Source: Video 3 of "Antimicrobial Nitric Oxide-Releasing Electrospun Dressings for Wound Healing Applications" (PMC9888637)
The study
The authors electrospin membranes from blends of polycaprolactone (PCL) and gelatin, crosslink them with genipin, load some with an NO donor, and test their material properties and their effects on bacteria and human skin cells.

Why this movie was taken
It is one of a set testing whether substances leaching from the membranes affect a cell-free gap in a cell layer. Human HaCaT keratinocytes expressing GFP (green, marks the cells) were seeded in 2-well culture inserts; after 6 h the inserts were removed, leaving a gap. Cells were kept in medium that had been exposed to membrane for 24 h. Here the membrane is P50 (50:50 PCL/gelatin by weight) without NO donor. Single panel, fluorescence, 10x objective, one image every 30 min for 16 h (33 frames). No clock or scale bar is visible in the two frames seen; black side borders are empty.

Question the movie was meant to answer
What do the cells and the gap do over time in medium conditioned by this membrane?

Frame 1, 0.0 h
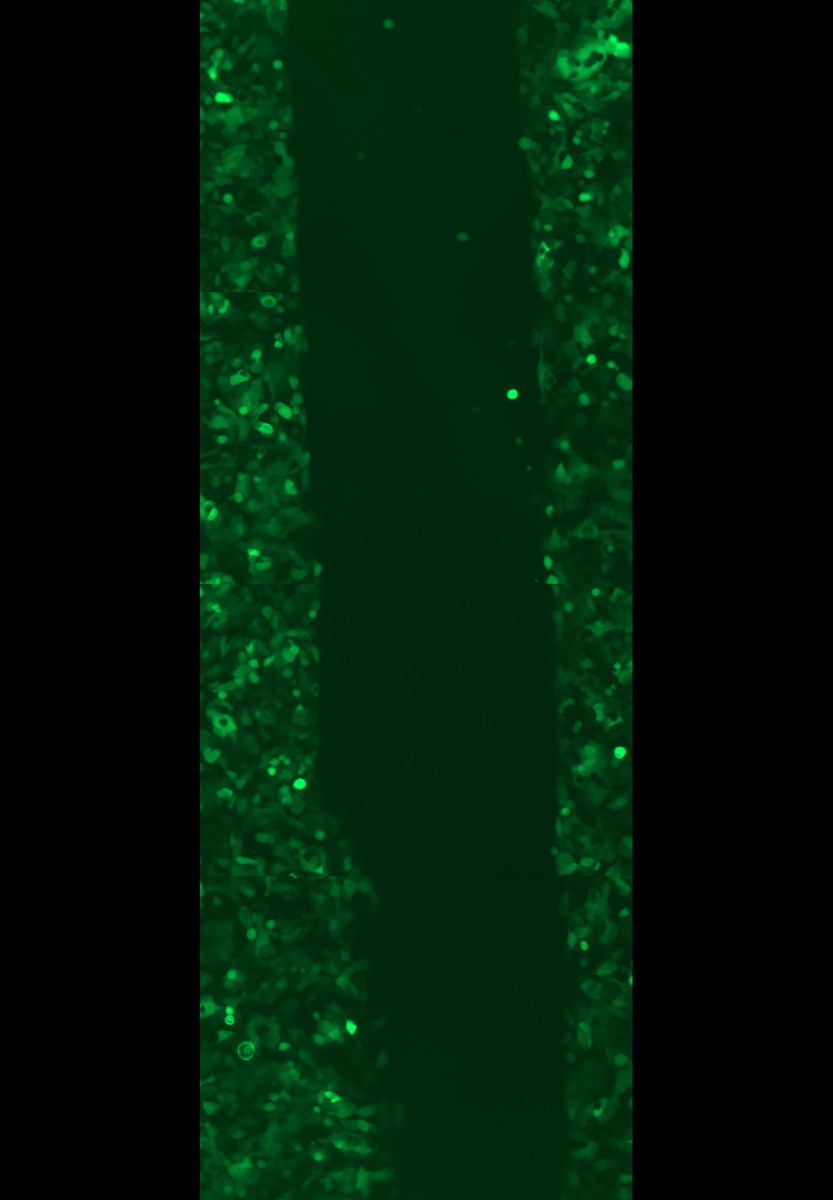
Two sheets of HaCaT keratinocytes, an immortal human skin line, face each other across bare substrate where the culture insert's wall stood. The insert was lifted rather than scraped, so these margins should be largely free of crushed cells, and the main cue to move is the newly free edge. In other keratinocyte work, edge cells respond by extending Rac-driven lamellipodia, gripping the substrate through integrins and pulling followers along through cadherin junctions, with EGF receptor signalling promoting the advance. Division can add cells behind the front. The experiment asks whether anything leaching from the P50 membrane, such as gelatin fragments or residual genipin, hinders this response; without the NO donor, it tests the material itself.

The sheets are crowded and have barely begun to invade: their borders are fairly straight, with no broad lamellipodia resolved in the close-up, and only a few rounded, probably loose or poorly attached cells lie in the gap. One sheet already reaches further in toward one end, so the starting width is uneven. GFP brightness varies from cell to cell, probably through expression level and cell thickness. The brightest round cells could be dividing, incompletely spread after only 6 h, or dying; one frame cannot distinguish these.

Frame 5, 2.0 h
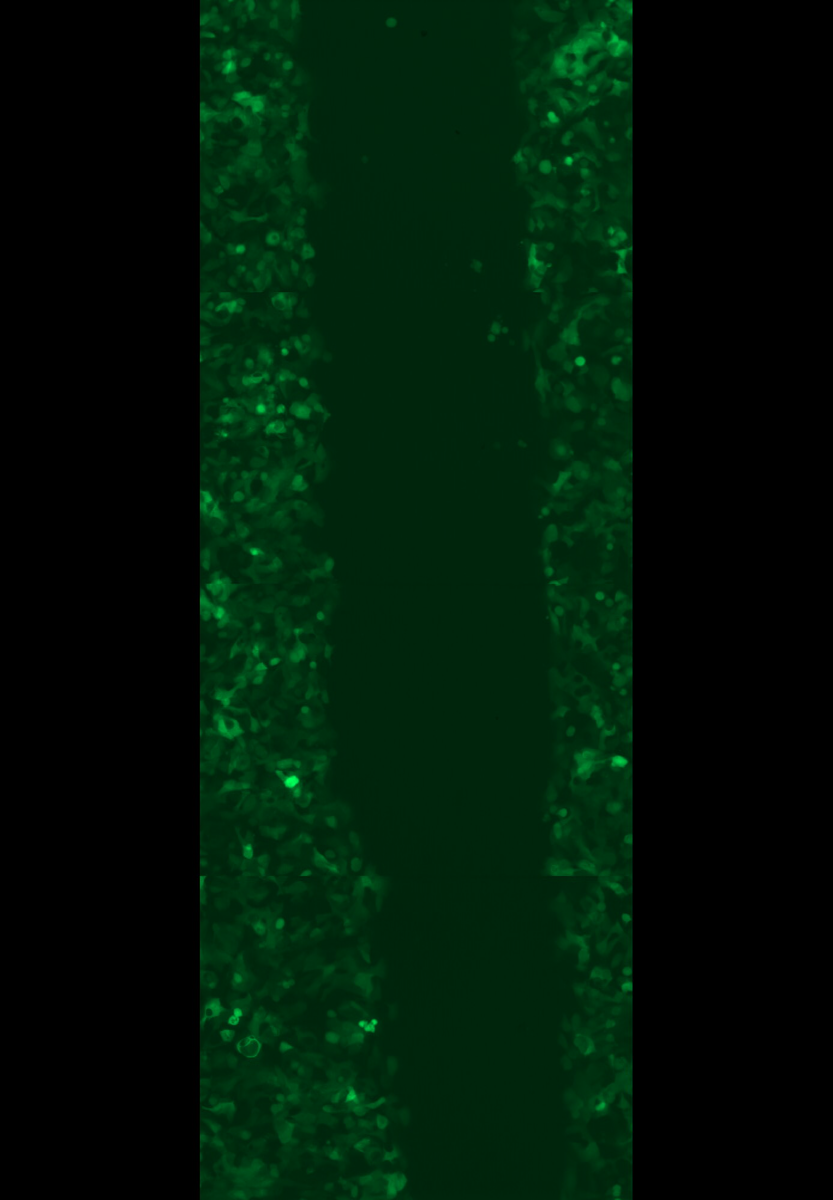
Both sheets have begun closing the gap, narrowing it by about a tenth in 2 h, with no sign yet that the membrane medium stops migration. Along most of their contact, the sheet that already bulged inward gains more ground than its partner. The fronts advance as continuous layers, and between 1 and 2 h most cells many rows behind them already drift toward the gap, in the bulging sheet at about half the front's pace. The two sheets move in opposite directions then, and a cell resting in the gap stays put after a small initial shift of the view, so the gain is not stage drift. Faint, flattened margin cells spread into the space, probably by Rac-driven protrusion while still joined to their neighbours. I see no clear division, so spreading and crawling probably supply most of the advance.

Near the bulging margin, one bright compact cell breaks into separate rounded lobes, suggesting apoptosis, although a loosening clump of cells is possible. A single event does not implicate the medium. In the gap, the brightest round cell vanishes between 0.5 and 1.0 h, and a small clump travels along the gap too fast for crawling, supporting the earlier reading of loose, unattached cells.

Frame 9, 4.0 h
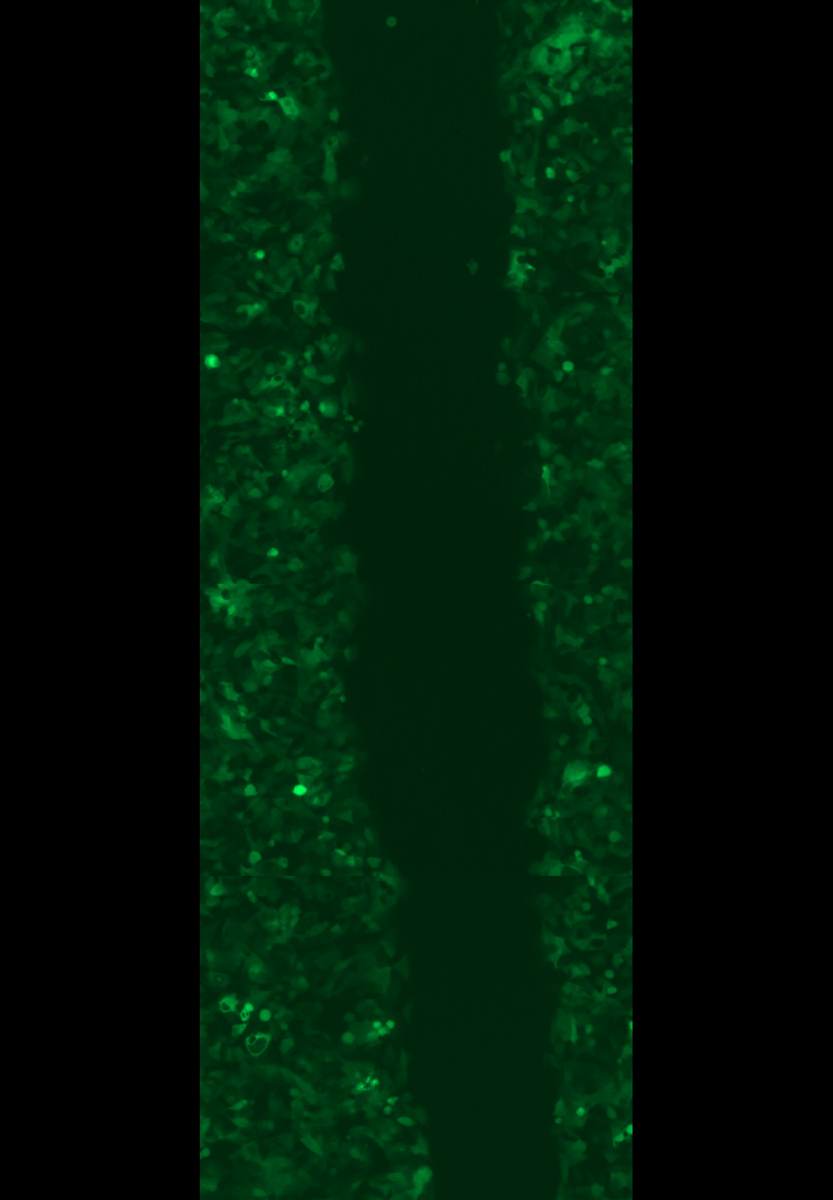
The sheets have shifted from starting to spread to steady collective migration. The gap narrows by about a fifth in these 2 h, roughly twice the earlier loss, so the P50-conditioned medium is not stopping closure. The sheet with the bulge gains more ground than its partner along most of the gap.

Rows well behind both edges now move toward the gap almost without exception and faster than before. Deep rows of the bulging sheet reach about half to two-thirds of front speed along most of its length, and one bright cell is even carried into view from the rear. Meanwhile an isolated cell in the gap stays put, which rules out stage drift. Margin cells thin into faint, broad fronts, so leaders probably pull on followers through cadherin junctions while followers also crawl.

One cell several rows back rounds up, becomes two equal bodies at 3.0 h, and the pair then elongates and flattens, a convincing division. Two more bright cells, one near the bulge and one farther along the same sheet, break into specks, and a pointed edge cell gives way to small round bodies. These are probably apoptosis, but still scattered, and the front advances regardless. The drifting clump lodges against the opposite sheet and then moves with it.

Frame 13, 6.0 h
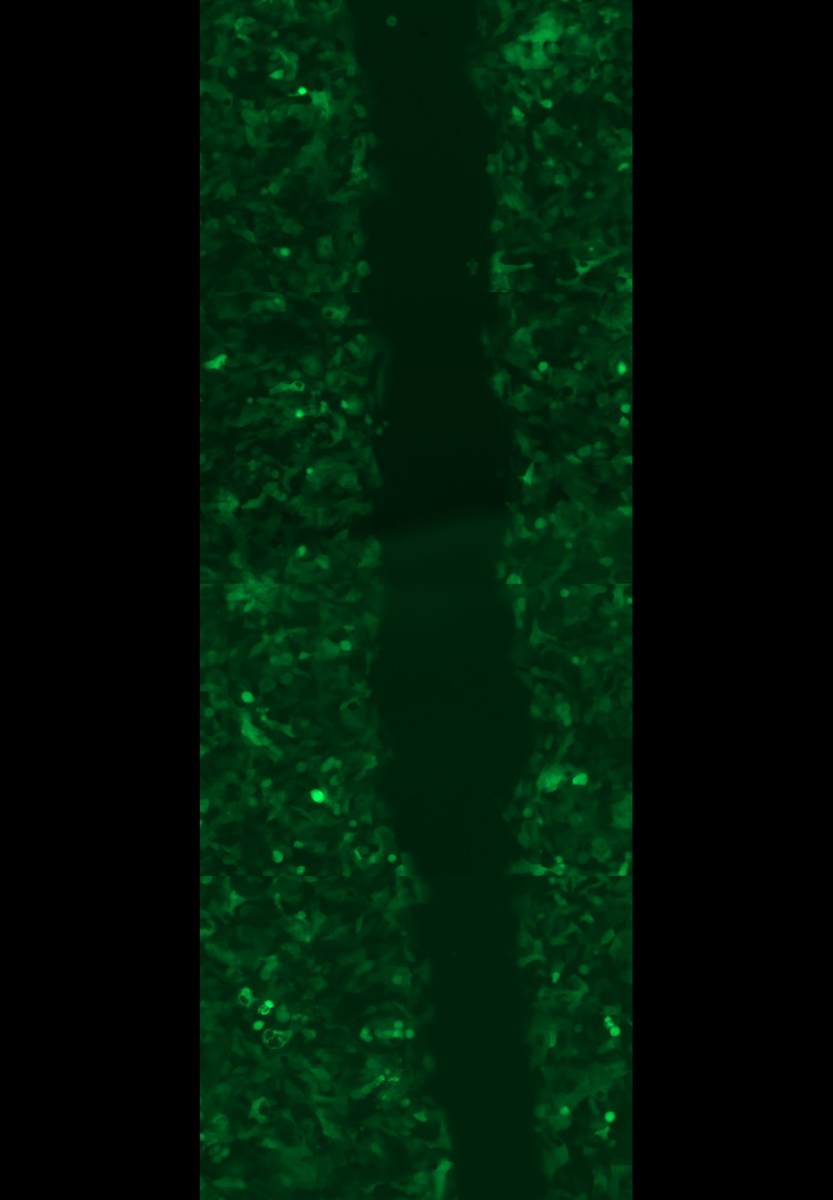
Closure is now sustained by whole-sheet migration: the gap loses nearly a third of its remaining width, an absolute rate at least as high as before, so the P50-conditioned medium still shows no inhibitory effect. The bulging sheet gains more along most of the gap, but where the gap is narrowest its partner now advances about equally.

In the bulging sheet, cells many rows back now travel toward the gap at three-quarters of the front's speed or more, up from about half to two-thirds. Motion is therefore probably spreading rearward by junctional pulling plus follower crawling, and the layer stretches less than before as it is carried forward. The isolated cell in the gap remains fixed.

Deep in that sheet, a rounded cell becomes two equal bodies at 4.5 h, which flatten into the layer by 5.0 h, another convincing division. Near the margin, another cell shrinks into a bright sphere, either pre-mitotic or dying. A crescent-shaped cell curls around a dim round body, possibly engulfing it. I see no widening cell loss. Uneven illumination makes GFP changes across the middle unreliable.

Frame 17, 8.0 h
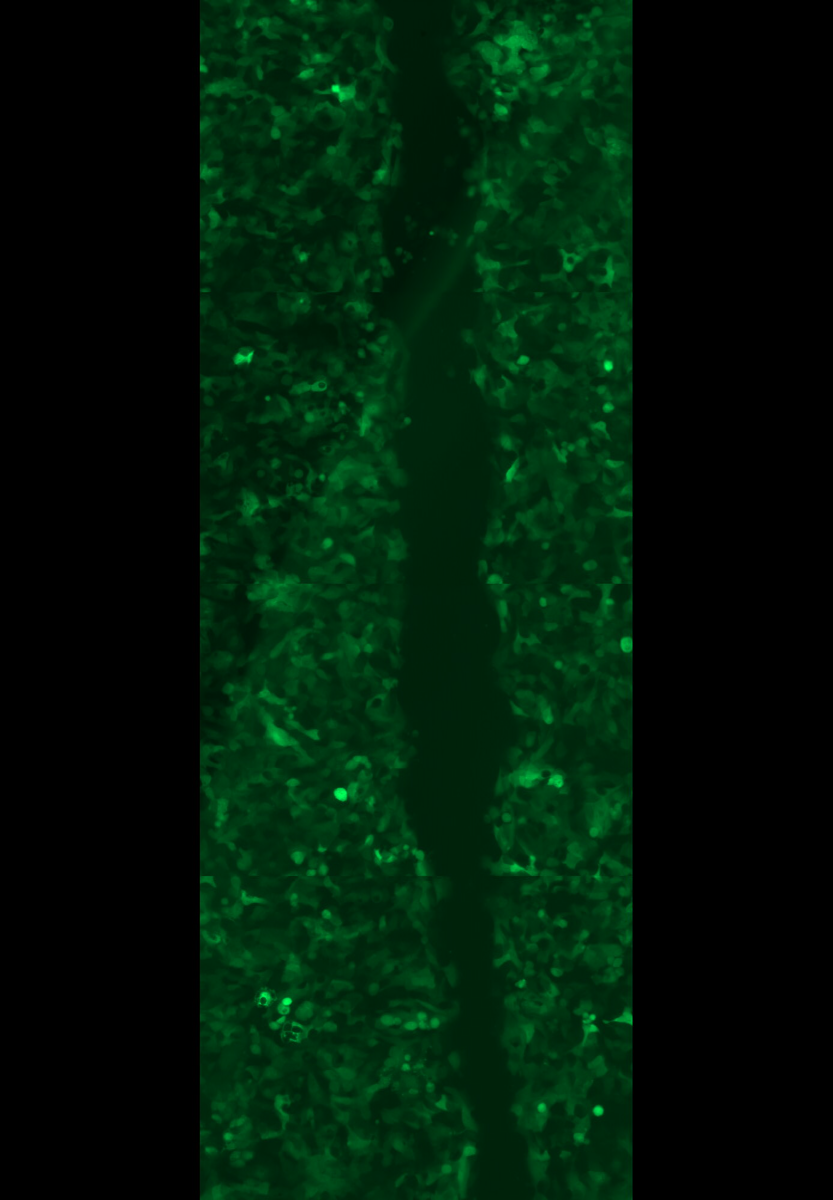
Closure continues at about the same absolute rate, no longer accelerating: the gap loses about two-fifths of its remaining width, without the sheets touching, so the P50-conditioned medium is still not visibly impeding migration overall. The bulging sheet again supplies the larger share, and its front reaches the fixed isolated cell.

In the middle of that sheet, cells many rows back now travel as fast as the front. The whole layer in view is probably drawn along through cadherin junctions and follower crawling, so the front relies less on stretching the cells just behind it. Toward the wider end, however, both sheets begin to slow together after about 7 h, opening a lag between that stretch and the rest.

Divisions become more frequent. By 6.5 h, at least three rounded cells, one of them in the partner sheet, each become a pair of similar bodies that then flatten, and by 7.5 h at least one more does the same, unlike the earlier fragmenting cells. Proliferation thus continues in this medium, though a handful of divisions adds little to closure. A brighter sphere stays round throughout, too long for typical mitosis, and is unspread or dying. The shifting bright zone is uneven illumination, not GFP induction.

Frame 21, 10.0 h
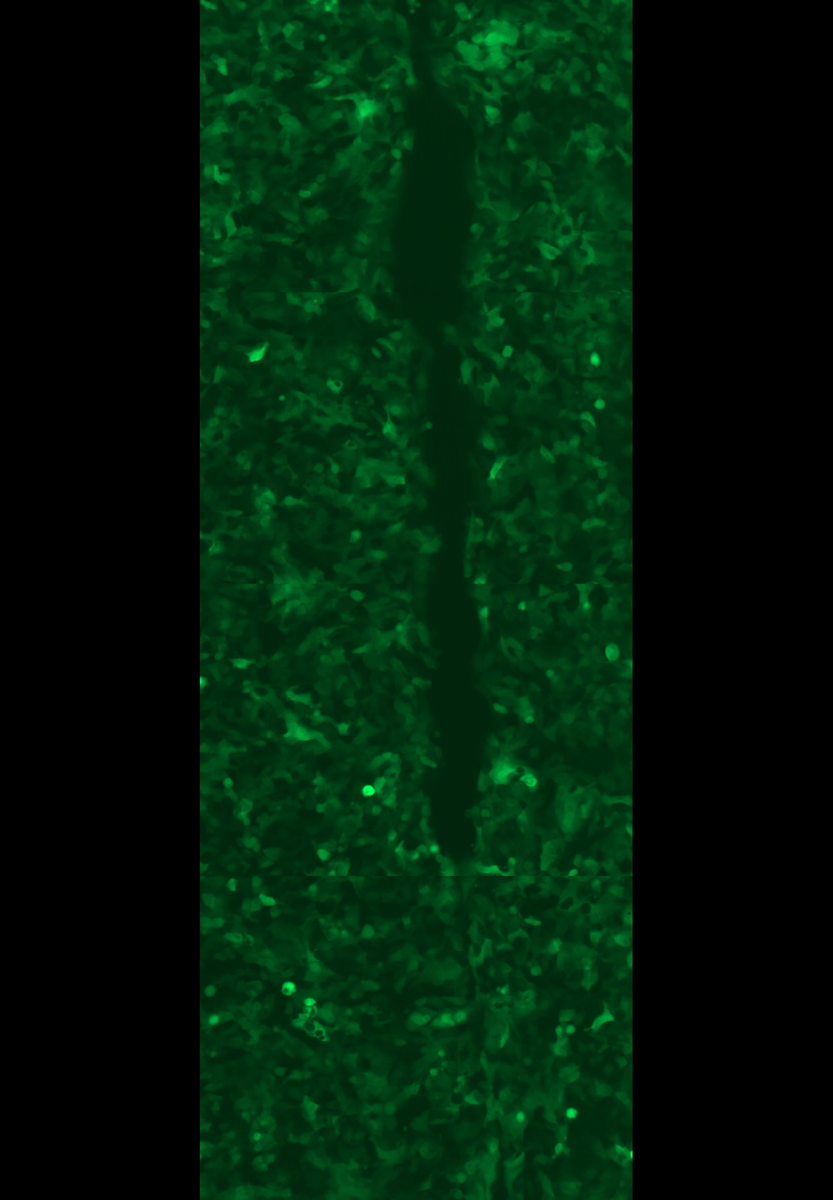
The sheets have moved from approach to contact: the open area falls by more than half, and the bulging sheet meets its partner along the originally narrowest end. A slit remains there at 9.0 h, scattered contacts appear by 9.5 h, and a thin, broken seam is left at 10.0 h. Thin margin cells meet first, where lamellipodia probably touch and begin forming cadherin junctions, though GFP cannot show junctions. The P50-conditioned medium therefore permits local closure.

Contact has not yet halted migration. Marked cells behind the seam keep approaching it from both sides at similar speeds, so any contact inhibition has not reached them. The partner sheet now contributes about equally there, while the bulging sheet still leads midway.

A wide pocket toward the other end narrows only about half as fast as the middle, because rows in both sheets there have slowed together, to about half or less of their earlier pace by 8 to 9 h, before the partner begins to recover. Closure is therefore locally uneven; one possibility is tension along the curved margins, and very thin cells could be missed. The persistent bright sphere rides along with its sheet without dividing, weakening a mitotic reading further.

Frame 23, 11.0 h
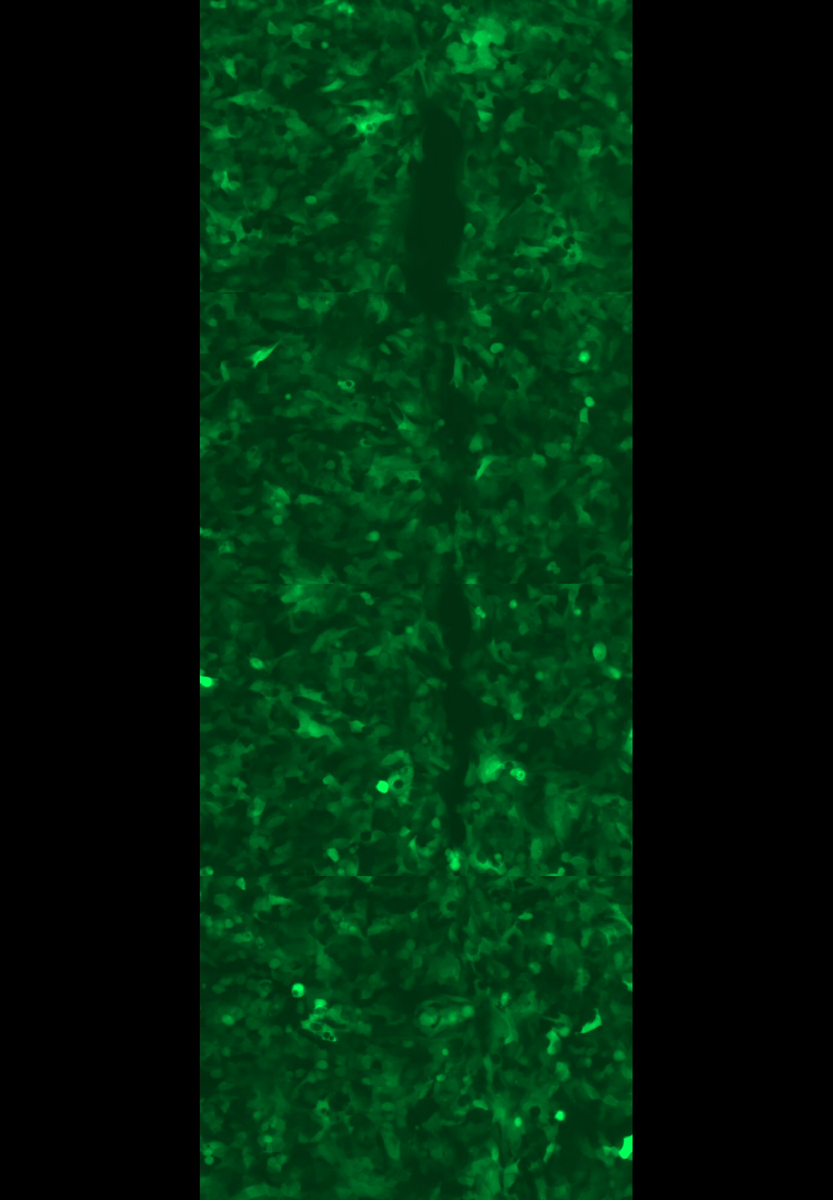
The sheets are closing what remains of the gap in several places at once, roughly halving the open area in an hour. Thin margin cells almost span the middle, and elongated cells with fine processes bridge the channel beyond the wide pocket. A continuous gap is thus becoming a pocket and a narrow slit, with new contacts probably made by lamellipodia. The pocket now narrows about as fast as the slit, as the cells beside it regain speed, so its earlier lag was not a lasting block.

Beside the slit, marked cells in both sheets converge at similar speeds. Behind the established seam, motion is now graded in both sheets: rows next to the seam have fallen to about a third of the speed of deeper rows or less, while the deeper rows keep arriving. This could be early contact inhibition or crowding, starting where the sheets touched.

A crescent-shaped cell pressed against the persistent bright sphere borders a sharp GFP-free cavity that appeared by 10.5 h, which could be a vacuole or an engulfed unlabelled body. I see no clear division or spreading cell loss.

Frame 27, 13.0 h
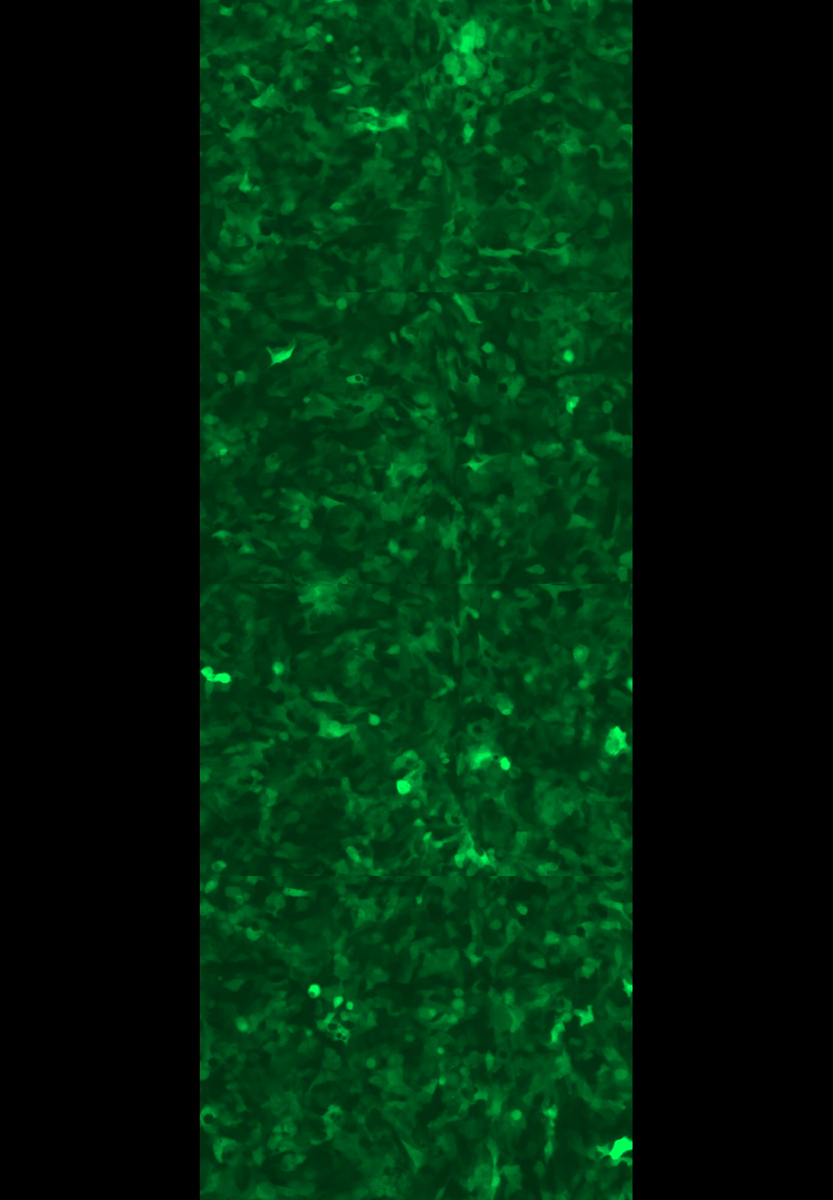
The two sheets complete closure, turning the last slit and pocket into a continuous layer, so the P50-conditioned medium permits full closure; whether it alters speed needs a control. The slit shrinks to a thin seam by 12.0 h. The pocket narrows steadily, is nearly covered at 12.5 h and holds no clear open area at 13.0 h, though very thin cells make the exact moment uncertain. Lamellipodial crawling probably finishes the job; an actin purse string cannot be excluded.

Beside the former slit, marked cells in both sheets slow progressively after contact, strengthening the case for contact inhibition or crowding. Some cells farther back keep moving toward the seam, so the layer is probably compacting as the stop signal spreads rearward.

The crescent cell's cavity becomes indistinct, which does not settle vacuole versus engulfment. One cell beside the seam condenses into a bright body, either pre-mitotic or dying, and a deeper cluster resolves into small round bodies, probably apoptotic. Neither disrupts the layer, and I see no clear division.

